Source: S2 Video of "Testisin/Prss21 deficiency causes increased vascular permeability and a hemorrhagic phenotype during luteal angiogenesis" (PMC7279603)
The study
The authors ask whether testisin, which is present on microvascular endothelial cells, has a function in angiogenesis. They use knockout mice, and siRNA knockdown in cultured human endothelial cells.

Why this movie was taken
It is the time course of an endothelial tubule formation assay. HMEC-1 cells (an immortalized human dermal microvascular endothelial line) were transfected with siRNA and, 72 h later, seeded on solidified Matrigel in 24-well dishes (75,000 cells per well), left about 10 min to settle, and imaged by phase contrast at 37°C. There is no fluorescent marker. Two cultures are shown side by side: non-targeting control siRNA (siNC) and testisin siRNA (siTs94). The panels carry no labels; from the caption order the left is probably siNC and the right siTs94. Images were taken automatically every 20 min for up to 24 h; the movie has 35 frames, with no printed clock or scale bar. Still images from this assay were taken at 4x.

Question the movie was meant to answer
How do the cells move and arrange themselves on Matrigel over time, and does this differ between control and testisin siRNA cultures?

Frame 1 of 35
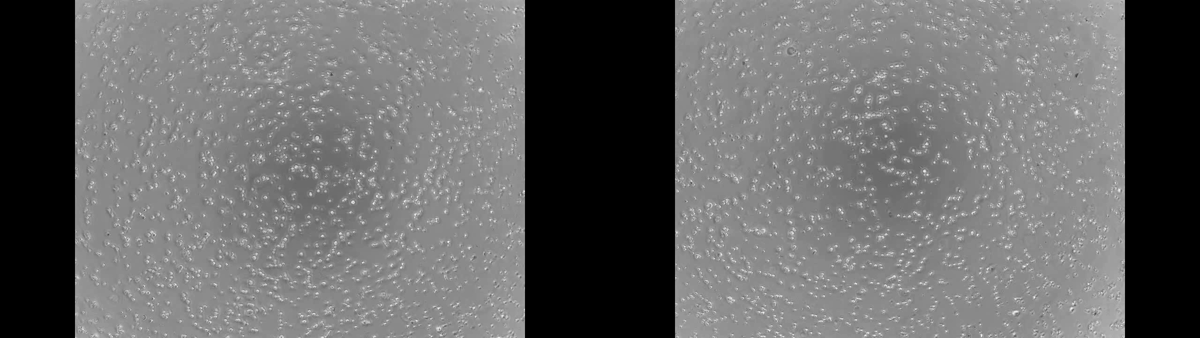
The HMEC-1 cells in both cultures have only just settled on Matrigel and have not yet begun to build a network. Nearly all are round and phase-bright, the look of cells that have barely spread, and they lie singly, in small clumps or in short rows, with no clear protrusions at this magnification. The rows and the loosely concentric pattern probably come from swirling and settling of the suspension, so they should not be read as early tubules.

Matrigel is a soft basement membrane gel rich in laminin and collagen IV. In other work, endothelial cells grip it through integrins, pull on it with actomyosin, sense neighbours through the strained matrix, then elongate and join through VE-cadherin junctions into cords enclosing cell-free spaces. This takes hours and depends mostly on migration and adhesion rather than division.

The experiment asks whether that self-assembly needs testisin, a serine protease anchored by GPI to the outer cell surface, where it could cleave matrix, receptors or junction-regulating proteins. Knockdown (probably the right culture) had 72 h to deplete it before seeding. Both cultures start rounded, dispersed and at broadly similar density, so a large later difference would be hard to blame on seeding alone.

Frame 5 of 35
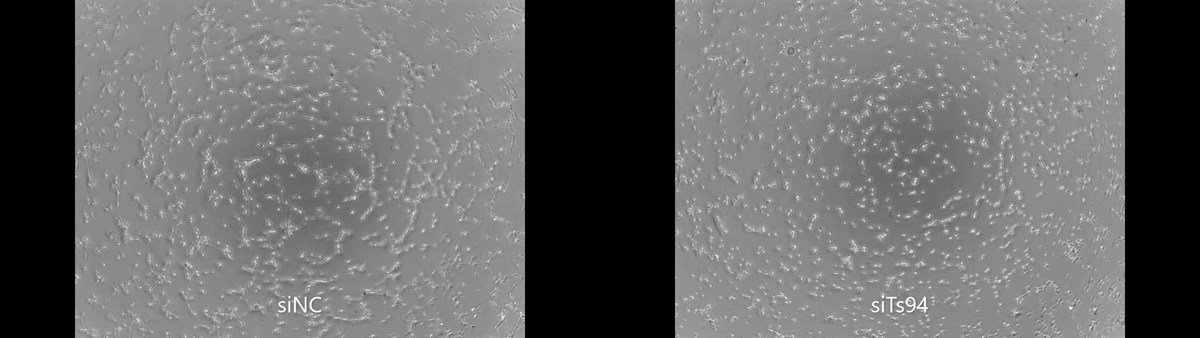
The control HMEC-1 cells have begun to self-assemble, while the testisin-knockdown cells lag. On-screen labels now confirm that siNC is on the left and siTs94 on the right. About 2.3 h have probably passed, because cell movement between frames suggests that each step spans one or two of the 20-min captures. Many control cells have drawn together into short, irregular, partly branched chains, opening cell-poor gaps between them. No polygonal mesh exists yet.

Most siTs94 cells are still separate and rounded, though some have joined: seeded rows below the centre have tightened into an elongated strand, and small clumps and a few short chains have formed, some near the well edge. So they can still adhere and elongate; what looks weaker is recruitment of more distant cells. Seeding rows may also serve as templates for the first cords, since neighbours there are already within reach.

Early chaining probably reflects integrin grip, actomyosin traction and new cell-cell junctions. Losing testisin could slow any of these, and phase contrast cannot say which. Delay and lasting failure also look alike at this stage.

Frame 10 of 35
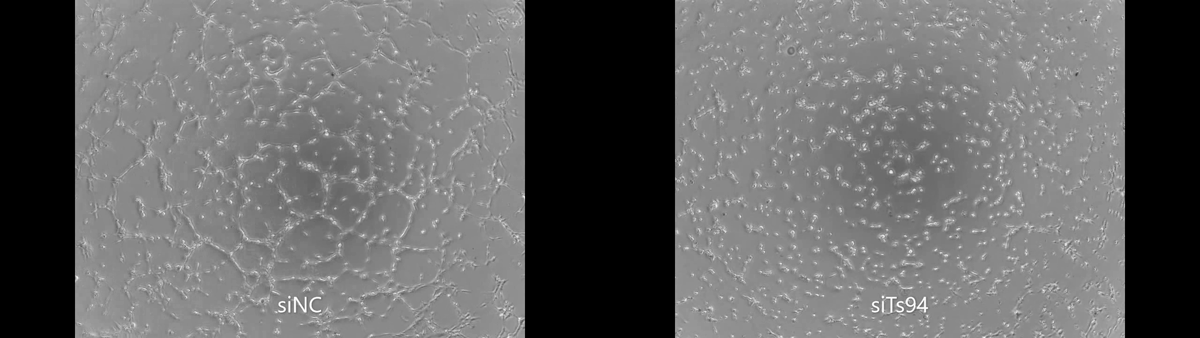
The control HMEC-1 cells have passed from chains to a network: over roughly the last 2.7 h, neighbouring chains joined end to end, first below the well centre, and now enclose several polygonal, cell-poor spaces. Cords have become longer and straighter and meet at three-way nodes, as expected if connected cells pull against one another and the gel. Stray cells remain inside the meshes, and some gaps are still open, so recruitment is incomplete. The interval is too short for most cells to divide; existing cells are being rearranged.

Most siTs94 cells remain rounded, gathered into pairs and small clumps without bridging the gaps. The strand below the centre did not last: within about an hour its two halves parted, then drew in to compact clusters, so a contact formed and then failed. Toward the well edge, though, cells have elongated into short, branched chains, so the defect is not uniform across the well. Short-range contact therefore survives, while elongation and linking are weak. Reduced integrin-based spreading, traction or junction stability could each explain this, as could poorer cell health or an siRNA off-target effect. A long delay remains possible.

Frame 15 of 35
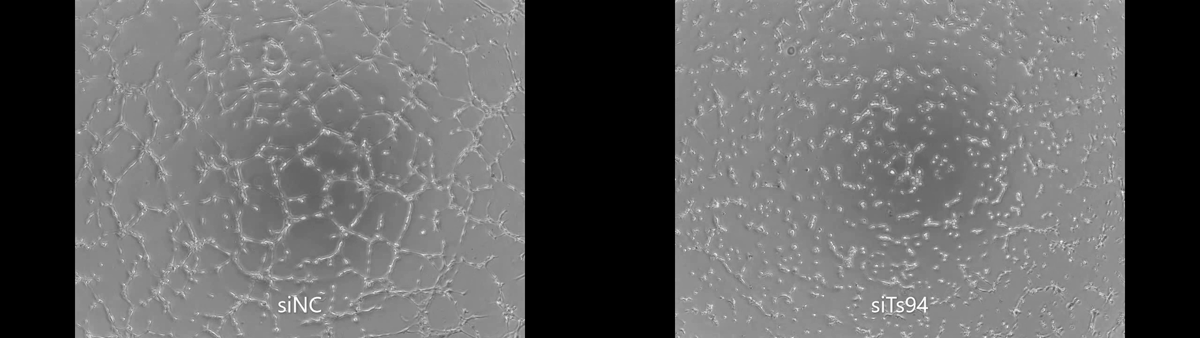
The control HMEC-1 cells are now extending and remodelling their network. Over about 3 h, chains in the outer field have linked into large polygons like those near the centre, and cords have become more continuous as cells gather along them and at star-shaped nodes. Fewer strays remain inside several meshes. Not every link holds: left of the centre, one cord thins and gaps while a fine process spans the neighbouring mesh. Such turnover suggests a balance between traction and junction strength, with tension probably pulling weak links apart while better-anchored cords persist.

The siTs94 cells have advanced only slightly. Their clumps are a little coarser, cells above the centre and at its middle have gathered into short branched chains, and the chains nearer the edge have tightened, but most cells remain compact and the gaps unbridged. They can therefore still move and adhere, so assembly is not completely blocked. At about 8 h, they form about as many separate groups as the control did at its early chaining stage, some 2.3 h in. That makes a brief delay unlikely; a long one remains possible.

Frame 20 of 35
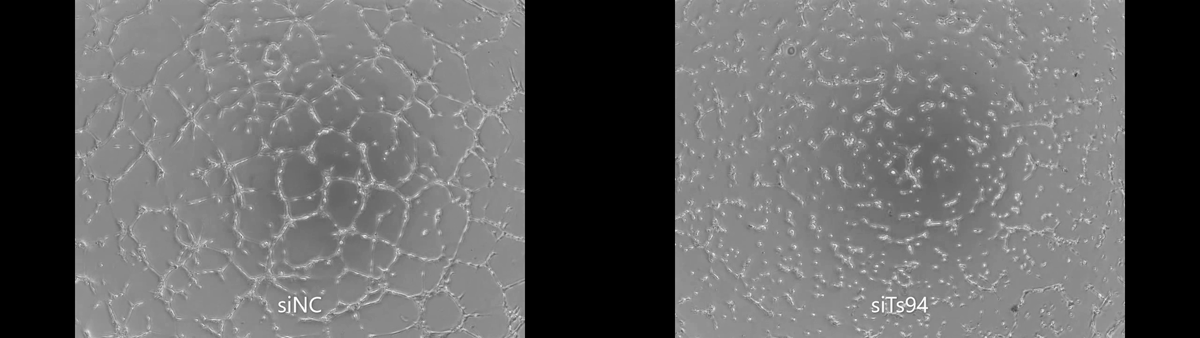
The control HMEC-1 cells are now mainly refining an existing network, adding some links while losing others. Near the well centre, cells at the left-hand cluster first joined the top of the neighbouring mesh; later, a side chain crossed a large gap and met the opposite cord, splitting one space in two. Meanwhile, the lower border of the adjacent mesh thinned from a multicellular cord to a fine process. Cells probably migrate along cords under tension and accumulate at stable nodes, leaving weaker links depleted. Central meshes look rounder, with fewer strays, as expected when tension becomes more balanced.

The siTs94 cells have gathered into a few longer chains, notably above and below the centre, while an older chain near the well edge has contracted into a compact arc, but they enclose no connected mesh. Controls went from early chains to polygons in a similar interval of about 3 h, so knockdown cells are not simply following the same course later at the same pace. Either they assemble much more slowly or stall at linking; cell health remains untested.

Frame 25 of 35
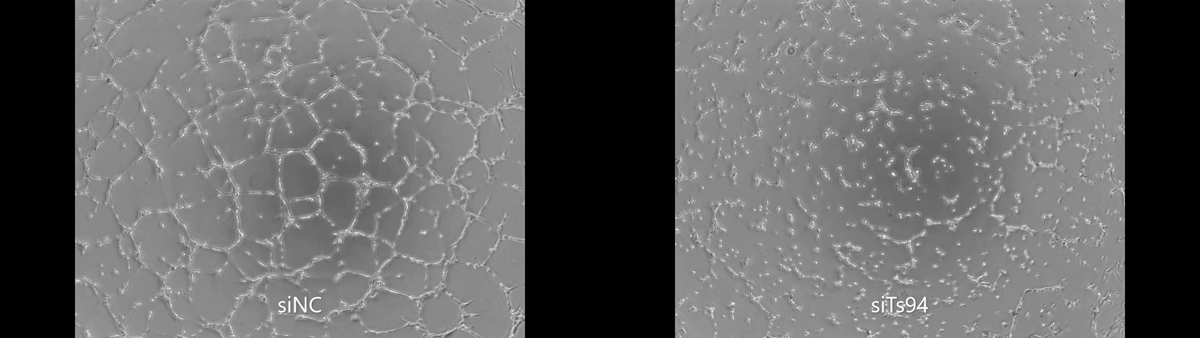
The control HMEC-1 cells are still rearranging a mature network, closing some meshes while opening others. Left of the well centre, a gap in a long cord filled with elongated cells, and a row of cells bridged to the neighbouring cord, dividing another mesh. Right of these, cells massed at one node while its leftward cord thinned to a fine process and the mesh border above broke. This supports my earlier idea that nodes gain cells at the expense of weaker links, probably through migration along cords and traction; local contraction of the gel could also contribute.

About 14 h after imaging began, the siTs94 cells have extended an arc below the centre into a longer branched chain, but still enclose no mesh. The chain above the centre has become more segmented rather than growing, so some links may not last. That favours impaired linking over pure delay, though weak traction, poor adhesion or poor health could all cause it.

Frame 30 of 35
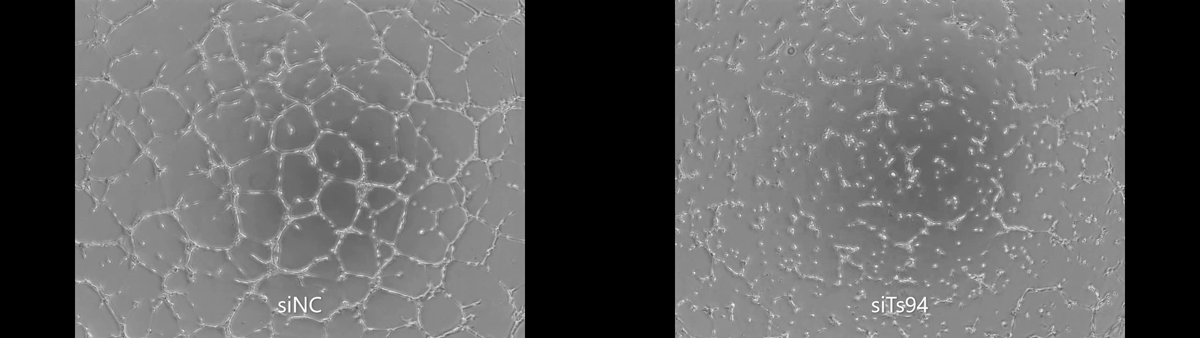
The control HMEC-1 cells are still maintaining their network by repair and replacement. The mesh border beside the dense node that I called broken has rejoined, so that gap was not a permanent loss. Below the well centre, cells extended down from a node and met the lower cord, closing a mesh; to the upper right, separate cells lined up into a new bridge. Meanwhile, the upper wall of a small mesh left of centre thinned to a fine process, effectively merging it with its neighbour. Loss of small meshes while open ones close probably reflects traction coarsening the network as junctions and cell supply allow repair.

Nearly 17 h in, the siTs94 cells have lengthened a chain above the centre, and a second, toward the well edge, has reached a neighbouring cluster through a thin process. The arc below the centre, however, has fragmented, and no mesh is enclosed. Continued movement argues against general cell death as the main cause. These cells can make and extend contacts, but links fail about as readily as they form, so chains do not add up to a network; junctions, traction and adhesion cannot be separated here.

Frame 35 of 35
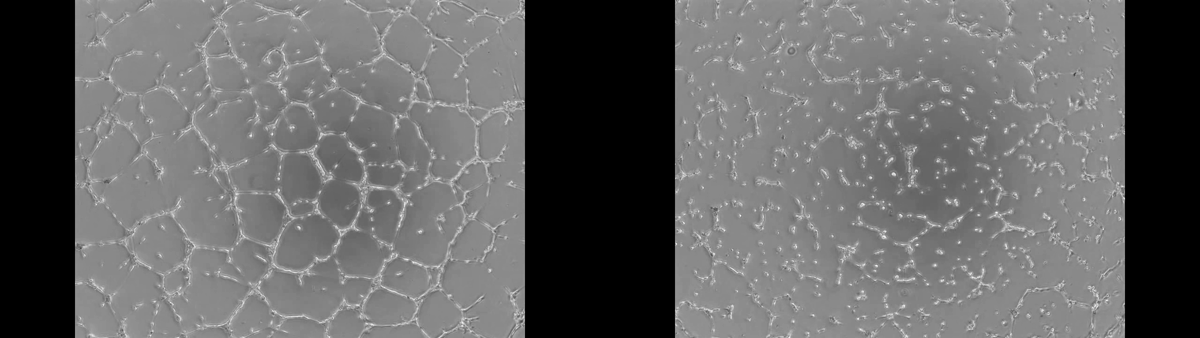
The siTs94 cells are still making links and losing others, with too little net gain to form a network. Over about 2 h, elongated cells bridged the left piece of the fragmented arc to the Y-shaped group beside it, and this join held; the arc's other end stayed separate. A clump beneath it then linked upward, the chain above the centre lengthened, and the Y-shaped cluster near the centre drew together into a narrow column. Meanwhile, the long chain toward the well edge lost its upper arm. Elongation, traction and junction formation therefore persist, but most cells remain in separate clumps, and no lasting mesh forms.

The control cells largely hold their network while still simplifying it. One cord right of the centre became more continuous, but side branches within nearby meshes thinned or broke, leaving larger cell-free spaces. Traction probably favours the well-populated cords.

The movie probably ends near 20 h, when the siTs94 cells are about as gathered as the control was at 3 to 6 h. It supports severely impaired assembly after testisin siRNA. It cannot exclude later catch-up or identify the mechanism. The companion movie shows similar failure with a second testisin siRNA, which makes an off-target effect less likely, though rescue is still needed.

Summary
HMEC-1 cells on Matrigel build cords by gripping the gel, elongating and joining neighbours; in other work this depends on integrins, actomyosin traction and VE-cadherin, and disturbing junctional actin reduces the network (PMC7411154). Both cultures began as rounded, dispersed cells at similar density. The steps between frames are uneven, probably one or two 20-min captures, so the movie likely covers nearly 20 h. By about 2.3 h, control cells had formed short chains, and by 5 h several polygonal meshes. By about 8 h the network reached the outer field. It then remodelled until the end: some cords thinned, broke or rejoined, new bridges divided meshes, side branches were lost, and cells gathered along persistent cords and at nodes. Separate cell groups fell from about 390 to 75. Traction probably competes with junction strength and cell supply, but no force or junction was measured.

The siTs94 cells stayed mostly rounded in pairs and clumps at 5 h, with short chains near the well edge, formed central chains by about 8 h, and assembled longer arcs by 11 h. Several links formed and then failed, and one arc fragmented and only partly rejoined. Groups fell from about 380 to only 210, near the control's level at 3 to 6 h. They never built a lasting, connected mesh.

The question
The movie answers how the cells arrange themselves clearly at the population level. Control cells go from dispersed to chains to a remodelling polygonal network, whereas siTs94 cells reach only clumps and disconnected chains. Frame 1 shows similar starting states, frame 10 the early divergence, frames 20 and 25 the failure of siTs94 chains to become meshes, and frame 35 the persistent difference. How cells move is answered only partly, because single cells are hard to follow at this magnification and with uneven intervals. Attribution to testisin is strengthened by the companion movie, where a second siRNA (siTs67) also leaves clumps and short chains. However, both movies show the same control well, each siRNA has one well, and there is no knockdown readout, viability measure or rescue. Gathering was still creeping forward in siTs94, so a much slower course remains possible.

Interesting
1. Control cords lose cells while nearby nodes gain them, sometimes leaving fine processes. This could mean migration along cords toward stable nodes, although gel contraction could also gather cells. Confidence is moderate; track labelled nuclei and gel-embedded beads, and test myosin inhibition.

2. The siTs94 cells join close neighbours but seldom bridge wider gaps, and some bridges later part, so reach, traction or junction stability may be reduced, leaving clusters below the connectivity needed for a network. Similar starting counts argue against fewer seeded cells, but poor health could look similar. Confidence is moderate. Vary seeding density, measure protrusions, traction and viability, and rescue with siRNA-resistant wild-type or catalytically dead testisin.

3. The late siTs94 arcs lie roughly along the concentric seeding pattern, so initial spacing may template cords when recruitment is weak. Confidence is low, because gel shape could also guide cells, and the first siTs94 chains appeared near the well edge. Seed micropatterned rows or uniform layers on flat gels and compare cord orientation.

